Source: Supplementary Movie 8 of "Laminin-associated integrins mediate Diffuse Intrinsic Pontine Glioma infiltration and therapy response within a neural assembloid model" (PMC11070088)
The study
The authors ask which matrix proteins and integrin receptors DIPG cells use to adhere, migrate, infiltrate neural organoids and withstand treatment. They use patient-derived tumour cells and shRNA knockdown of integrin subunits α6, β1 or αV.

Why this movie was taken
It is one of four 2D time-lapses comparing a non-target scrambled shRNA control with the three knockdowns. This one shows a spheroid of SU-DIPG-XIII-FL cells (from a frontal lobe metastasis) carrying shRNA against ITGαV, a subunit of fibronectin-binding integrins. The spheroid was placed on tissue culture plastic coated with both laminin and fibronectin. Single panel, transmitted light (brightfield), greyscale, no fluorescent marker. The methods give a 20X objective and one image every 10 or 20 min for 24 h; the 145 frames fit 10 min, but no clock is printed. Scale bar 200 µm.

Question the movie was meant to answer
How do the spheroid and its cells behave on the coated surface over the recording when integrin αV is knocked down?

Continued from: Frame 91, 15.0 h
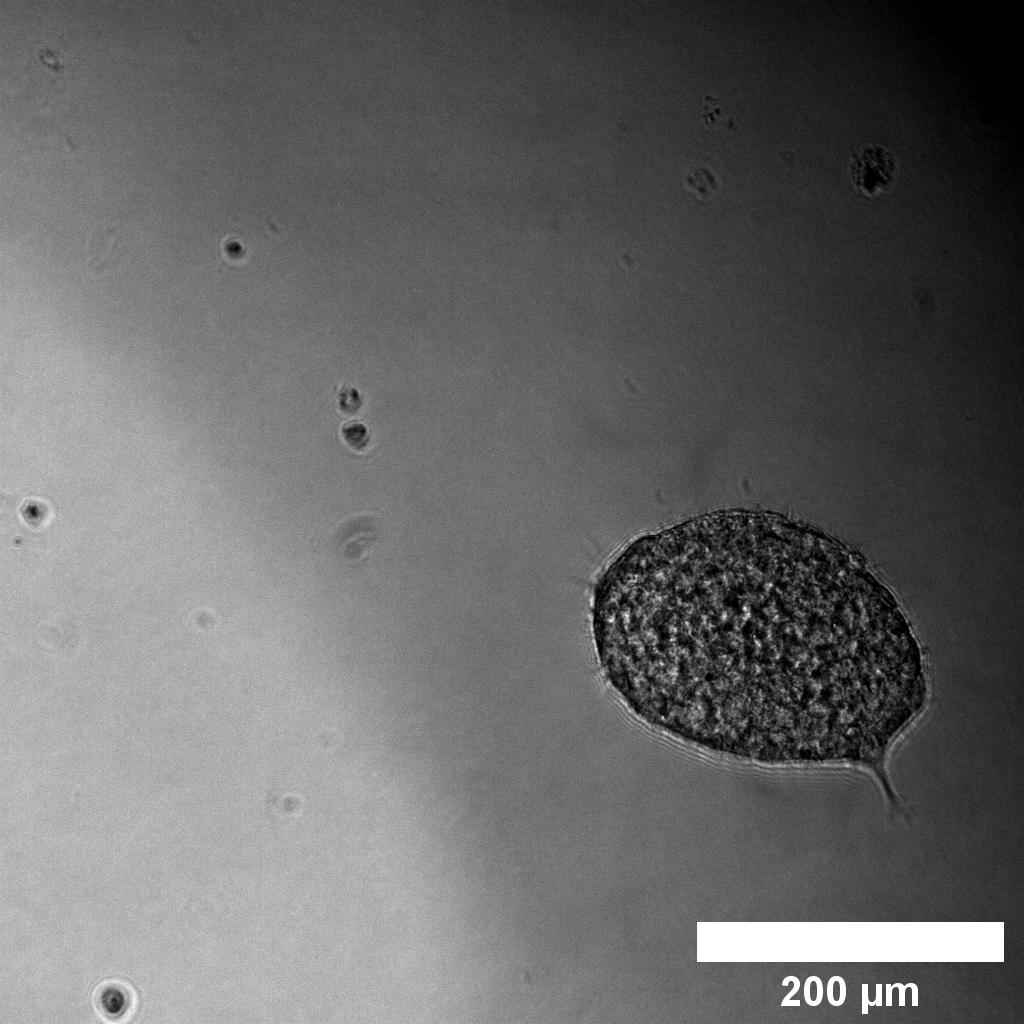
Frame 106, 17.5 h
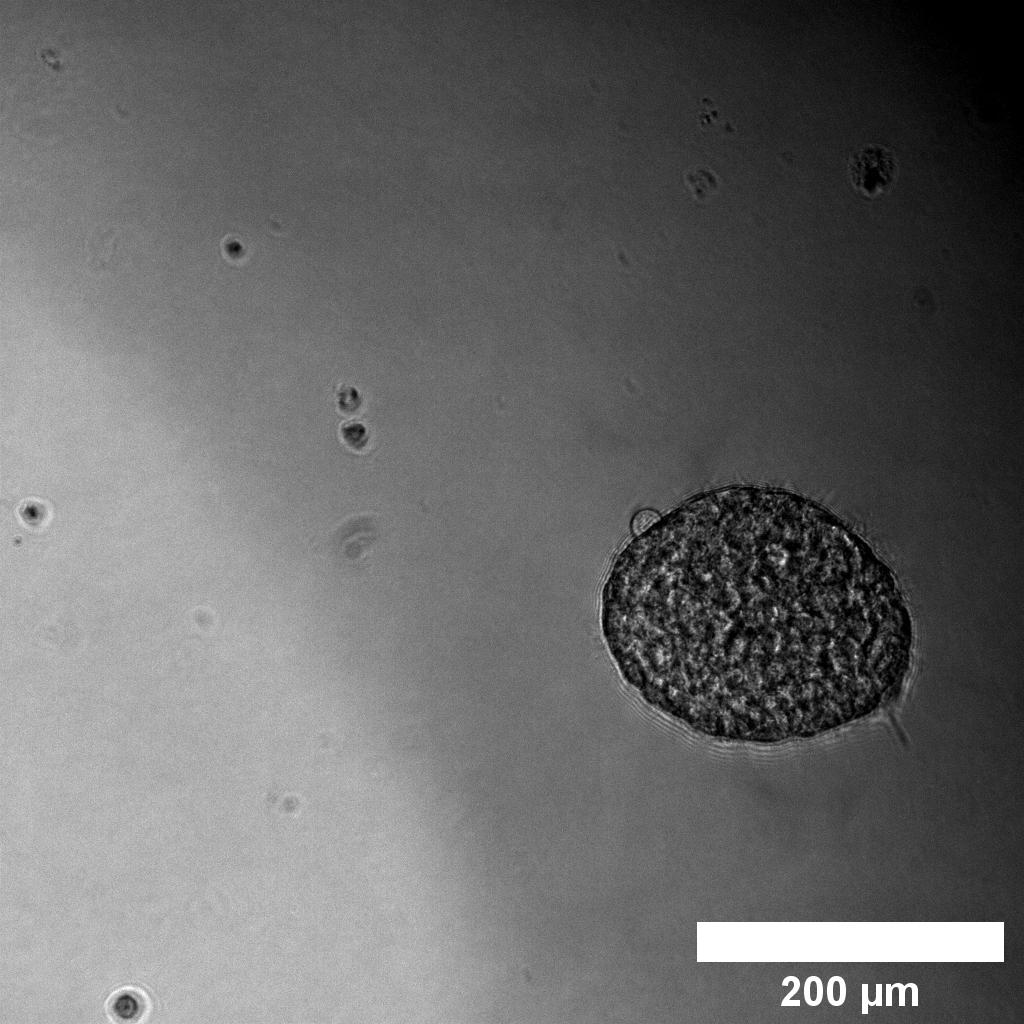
The spheroid hangs most of its visible outward pull on one process, then loses that grip suddenly and rounds up. The process thins and lengthens from about 35 to 75 µm by 16.7 to 17.0 h. Its tip sweeps roughly 45 µm sideways, so it is probably letting go and regripping rather than pivoting on one fixed adhesion. From about 16.0 to 16.3 h rim cells spread a short fan at its base, gone by 16.7 h, so no broad front follows.

The process is bent at 16.8 and 17.0 h and straight again, as if taut, at 17.2 h. Within the next 10 min it collapses to a stub with a dark knob at its end, and the body shifts about 10 µm away while neighbouring cells stay put. This suggests that it carried tension until its adhesion failed. By 17.5 h a thin process about 25 µm long stands there again. Overall, the spheroid shortens from about 225 to 205 µm, and no cell is left in the vacated strip.

On the rear rim, a bulge appears by 15.8 h and subsides completely by 16.8 h. At 17.0 h a new, clearer swelling rises at about the same place and becomes a round blister nearly 20 µm wide. Repeated blebbing under cortical pressure is likely, though a rounded or dying cell is possible.

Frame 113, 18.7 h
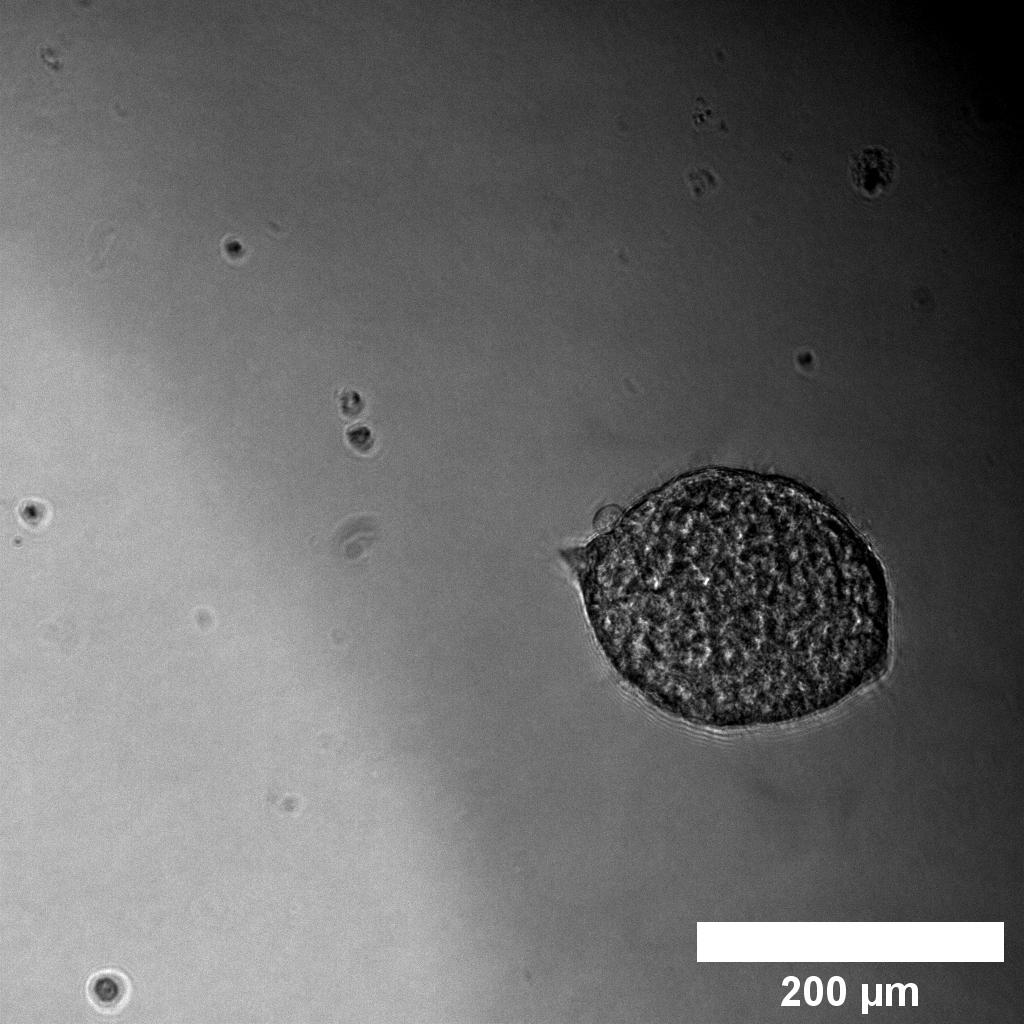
The spheroid is switching its grip from the lower front to the rear, reversing its direction of pull. The front process stays short until 18.0 h, then stretches to about 45 µm by 18.3 h as the front rim draws back roughly 10 µm. It is gone by 18.5 h, leaving a blunt corner, as expected when an adhesion under load slips or fails.

At the rear, a nub appears by 18.3 h and becomes a dark, triangular process about 20 µm long by 18.7 h. Its tip barely moves in the last 10 min, so it has probably gripped. The body ends about 15 µm rearward, its size nearly unchanged. Remaining integrins or residual αV could support this contact.

The clear rear blister persists and travels with the rim. Because ordinary blebs usually retract within minutes, a stalled bleb or swollen, dying cell now seems likelier than the active blebbing I favoured. A small lobe on the lower margin around 18.0 h is gone by 18.5 h, so it better suits ordinary blebbing.

A round cell enters from outside the field at roughly 6 µm/min, probably drifting; its origin is unknown.

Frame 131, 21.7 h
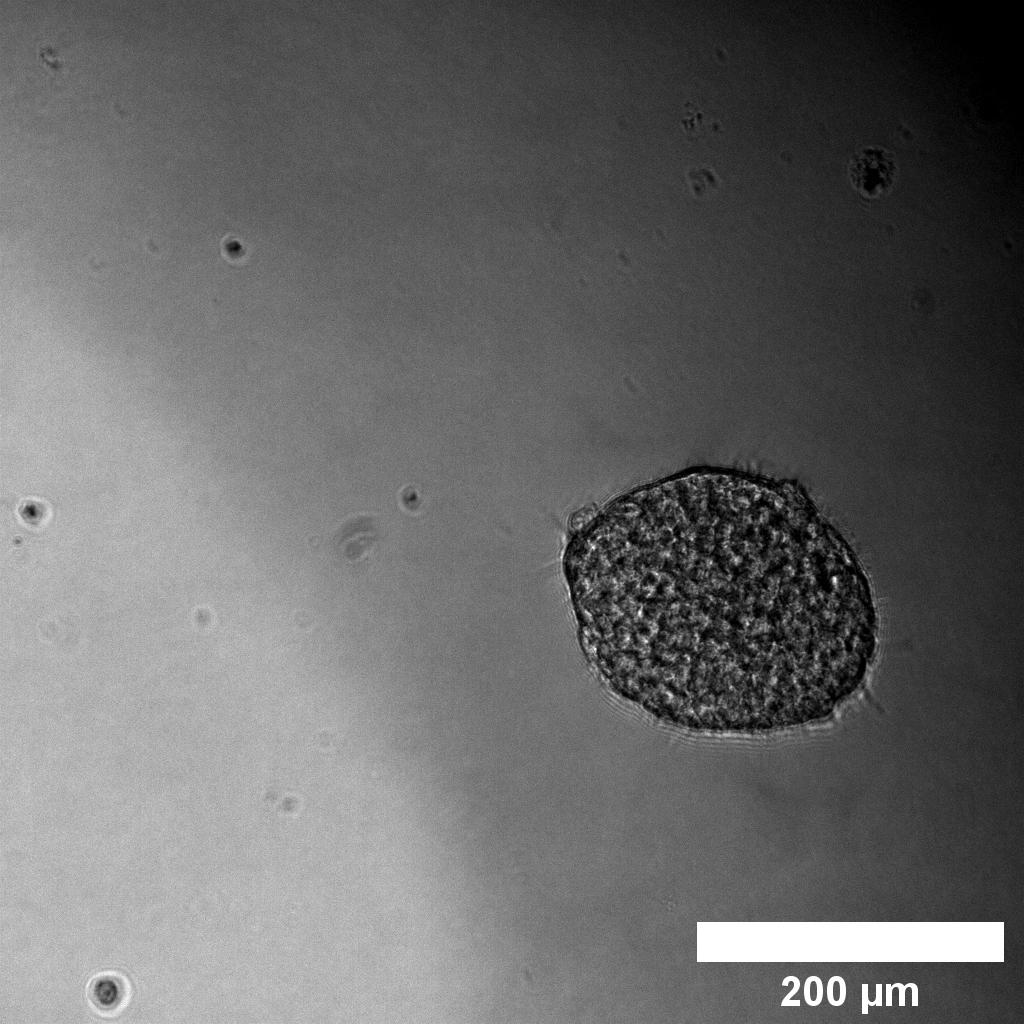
The spheroid draws itself toward its rear grip, then settles into a rounded mass held by many weak-looking contacts. The rear process tip stays nearly fixed from 19.2 to 20.7 h while the rear rim advances about 10 to 15 µm toward it by 20.2 h, as expected if actomyosin pulls on an anchored adhesion. The process is gone by 21.2 h without marked recoil, so little tension probably remained. Length stays near 200 µm: the body has shifted rather than spread, with no visible detached cell.

Clear lobes appear on several margins by 19.2 h. The upper one is gone by 20.2 h, when a thin spike stands nearby, and the lower one by 20.7 h, consistent with blebbing. The older rear blister persists but flattens. Fine fibres now ring much of the rim, possibly supported by remaining integrins.

The incoming round cell stops by 19.7 h, suggesting settling or attachment. The long-stationary pair vanishes between 21.2 and 21.7 h, probably by detaching.

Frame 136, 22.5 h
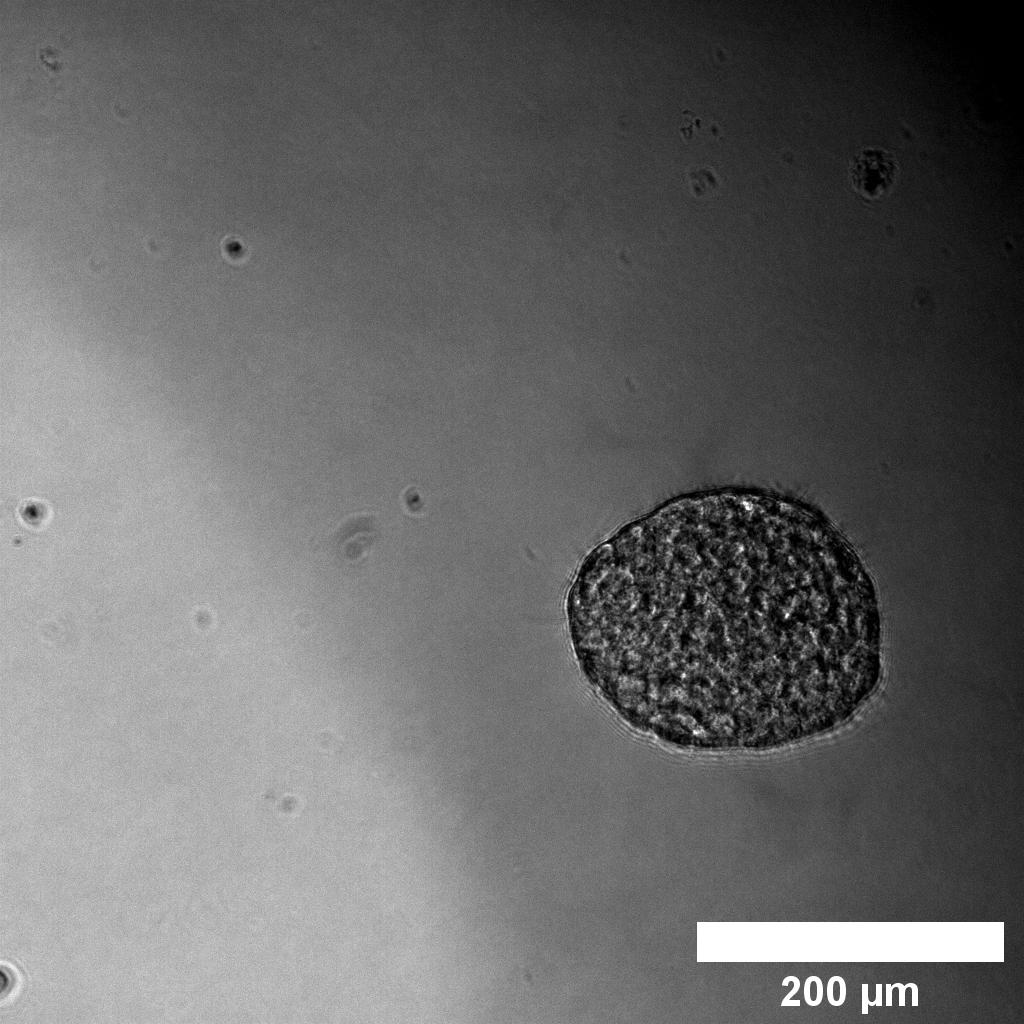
The spheroid is sliding or rolling as a loosely held, cohesive body rather than spreading. Its upper rim retreats and its lower rim advances by about 13 µm, gradually after 21.8 h, while most nearby cells stay put. Its size hardly changes, at about 205 by 172 µm, and no protrusion leads the way. It also rocks a few micrometres rearward, then back, so passive settling after weak contacts slip seems likelier than traction.

The fibres at the lower front are lost by about 22.0 h, and the rear corner smooths. Short fibres remain along the upper rim, perhaps as retraction fibres. Remaining integrins may still hold the mass, but cohesion and cortical tension appear to dominate.

The old rear blister shrinks by 21.8 h and is gone by 22.0 h. Reabsorption would suit a long-lived bleb, weakening my swollen, dying cell reading, though rolling could have hidden it. No cell visibly leaves; a separate round cell crosses about 65 µm in 20 min, probably drifting.

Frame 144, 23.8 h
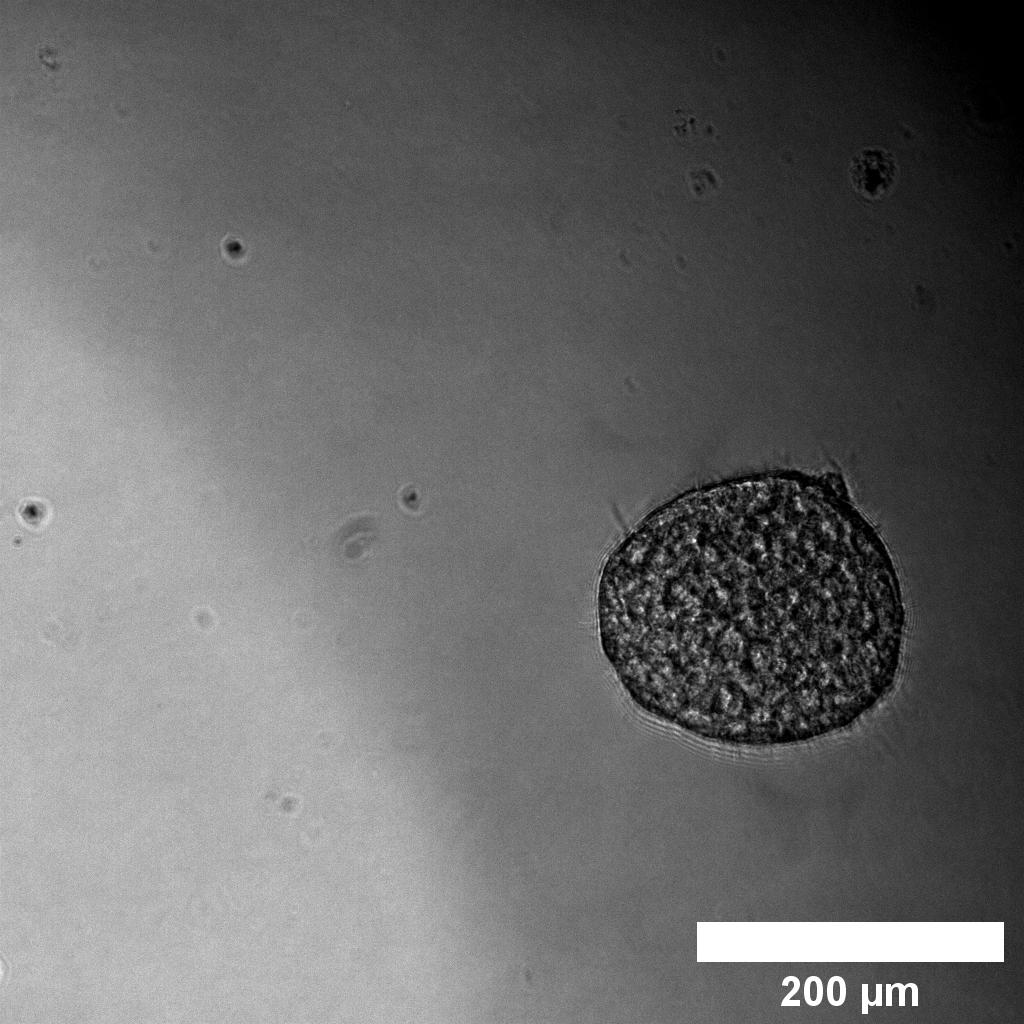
The spheroid grips the surface again and is drawn toward a new process, still as one cohesive body. On its upper flank, a nub present by 22.7 h becomes a dark, flared process about 20 µm long by 23.2 h, as expected for a rim cell or part of one attaching. The gap to the rim then closes, and by 23.8 h the process is a short, fringed corner displaced along the margin, so this grip probably slipped or was replaced.

Thin processes on the opposite shoulder fade between 23.3 and 23.7 h, and one is present again by 23.8 h. After their loss that rim moves about 10 µm inward, consistent with released tension. Overall the body shifts about 20 µm, first toward the upper flank and then, after 23.3 h, sideways toward the process, while neighbouring cells stay put. Renewed traction weakens my passive-settling reading, though rolling remains possible.

The spheroid ends slightly rounder, about 198 by 178 µm, little larger than at the start. With αV targeted, remaining integrins or residual αV probably sustain repeated attachment but not lasting spreading or visible dispersal; attributing this to αV loss requires the control.

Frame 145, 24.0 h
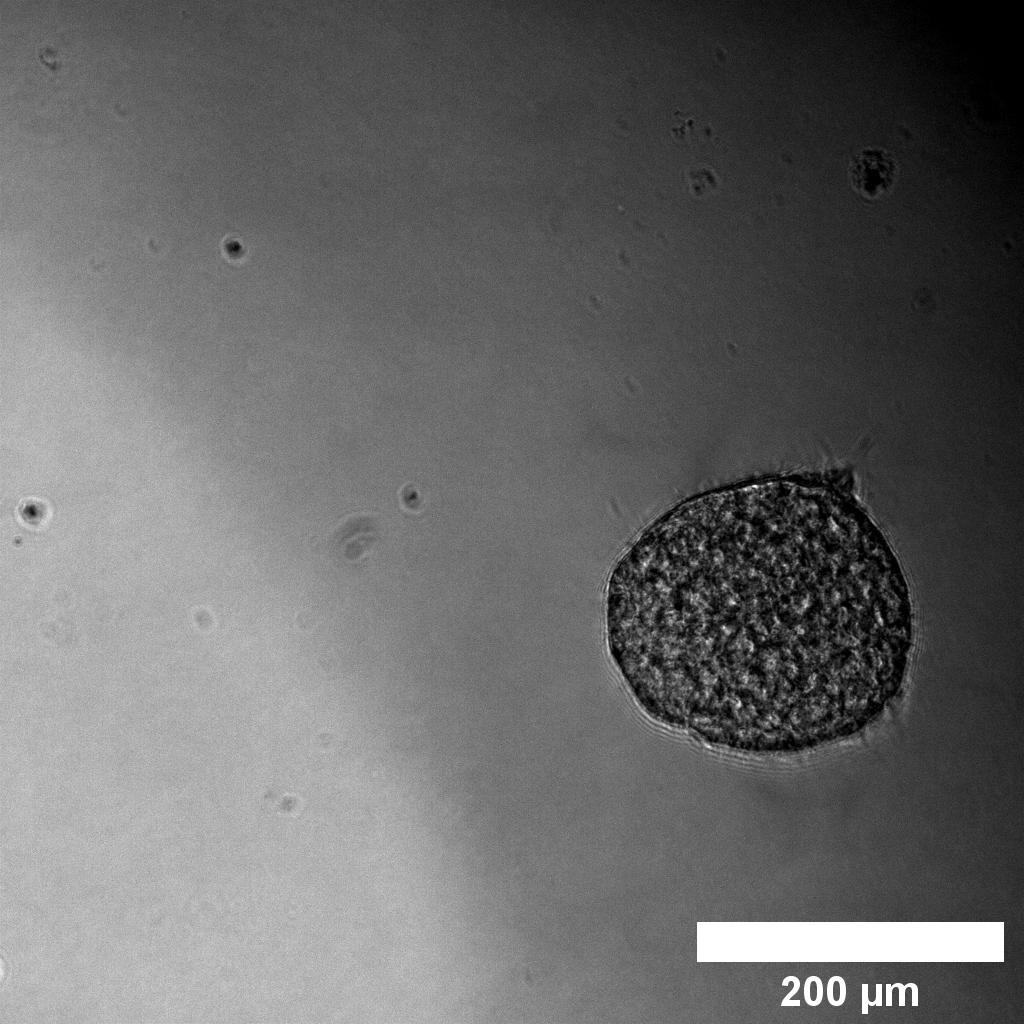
The spheroid is still inching along as one cohesive body at the end of the recording, around its upper-flank grip. In these 10 min the mass and its fringed corner move together by about 5 µm, while attached neighbours stay put. The corner becomes more pointed, with fine fibres reaching beyond it. As the lower rim advances about 5 µm and the upper rim holds, the body lengthens slightly in that direction, so the corner probably carries some tension but slips or is renewed. The internal pattern of cells also changes, so slight rolling or a focus shift could contribute. A small notch on the lower margin may be a cell or bleb bulging.

Over 24 h, this αV-targeted spheroid attached, stretched and let go repeatedly, ending only slightly larger than it began. Remaining laminin or fibronectin receptors, or residual αV, probably supported those grips. Lasting spreading and visible dispersal did not follow, but whether αV loss explains that depends on the scrambled control.

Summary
The spheroid behaves as a contest between attachment at its rim and cohesion within it. Rim cells grip the laminin and fibronectin, probably through integrins other than αV or through residual αV. Actomyosin then probably pulls, while cell-cell adhesion keeps the mass together. A compact sphere of about 173 µm at 0.0 h captured a neighbouring cell by 1.7 h and was stretched between opposing grips by 2.2 h. It then sent out a collective stream of cells, spanning at least 330 µm at 5.3 h, where its front met the field edge. The stream had withdrawn by 6.7 h, when the footprint was about 1.8 times its starting area. Edges recoiled as grips failed (2.7, 7.2 h), suggesting adhesions under tension. A broad front formed by 8.7 h, but the spheroid contracted to a near-smooth ovoid by 10.8 to 11.3 h. Afterwards it relied on single narrow processes. A tethered spindle-shaped cell was pulled back to the mass at 14.8 h, and a process about 75 µm long collapsed within 10 min at 17.3 h. From 18 h it shifted and regripped with little change in size, ending at about 198 by 180 µm, roughly 1.2 times the starting area.

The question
With αV targeted, the spheroid still attached, extended processes and moved about 140 µm overall, but it did not spread lastingly or visibly disperse. The 2.7 and 7.3 h frames show stretched corners and fringes. Those at 17.5 and 24.0 h show a rounded, cohesive mass with few processes. In the companion movies, the scrambled control spread from a core of about 165 µm to a ragged sheet about 400 µm across by 24 h. The α6 and β1 knockdown spheroids stayed rounded and never stretched in this way. The αV spheroid lies between them: it grips and pulls, as they do not, but fails to hold its spread as the control does. This fits αV helping to stabilise spreading, with α6 and β1 needed for the grip itself. It is one spheroid per condition, with no measure of knockdown here. The control already had processes in its first frame and the β1 spheroid was larger, so start conditions differ. The front also met the field edge around 5.2 h, 8.7 h and 14.0 h, so an escaping cell could have been missed, although the cell at 14.0 h returned. The mixed coating cannot show which receptor or matrix protein supported each grip.

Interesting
First, the spheroid advanced early and then partly fell back. Its centre lay about 150 µm from the start by 7.3 h and nearly 170 µm at about 9 h, only about 110 µm at 20 to 22 h, and about 140 µm at the end. Early adhesion may have waned through receptor turnover, matrix change, increasing cohesion or light stress. Movement alone does not prove grip: the β1 knockdown spheroid also shifted about 150 µm while staying round. I am confident of the pattern, not the cause. In glioblastoma aggregates, assembling a fibronectin matrix keeps cells connected and slows spreading (PMC3184095), so fibronectin staining would be useful. Fresh coating, altered light dose and traction force microscopy with paxillin imaging would also help.

Second, the spheroid advanced toward attached neighbours, joining a fringed cell by 1.7 h and reaching a clump by 4.7 h. Neighbours could act as anchors or attractants, but with two encounters, chance is plausible. Placing differently labelled cells at set distances, with and without cadherin blocking, would test this.

Third, clear swellings recurred on the rim. One at the rear lasted about an hour and subsided by 16.8 h. Another rose at about the same place at 17.0 h and stayed until about 21.8 h, far longer than the roughly one-minute cycle taken as typical of blebbing (PMC4632591). The second could be a stalled bleb or a swollen, dying cell; I am unsure. Membrane and actin reporters, a death dye and myosin inhibition would distinguish them.

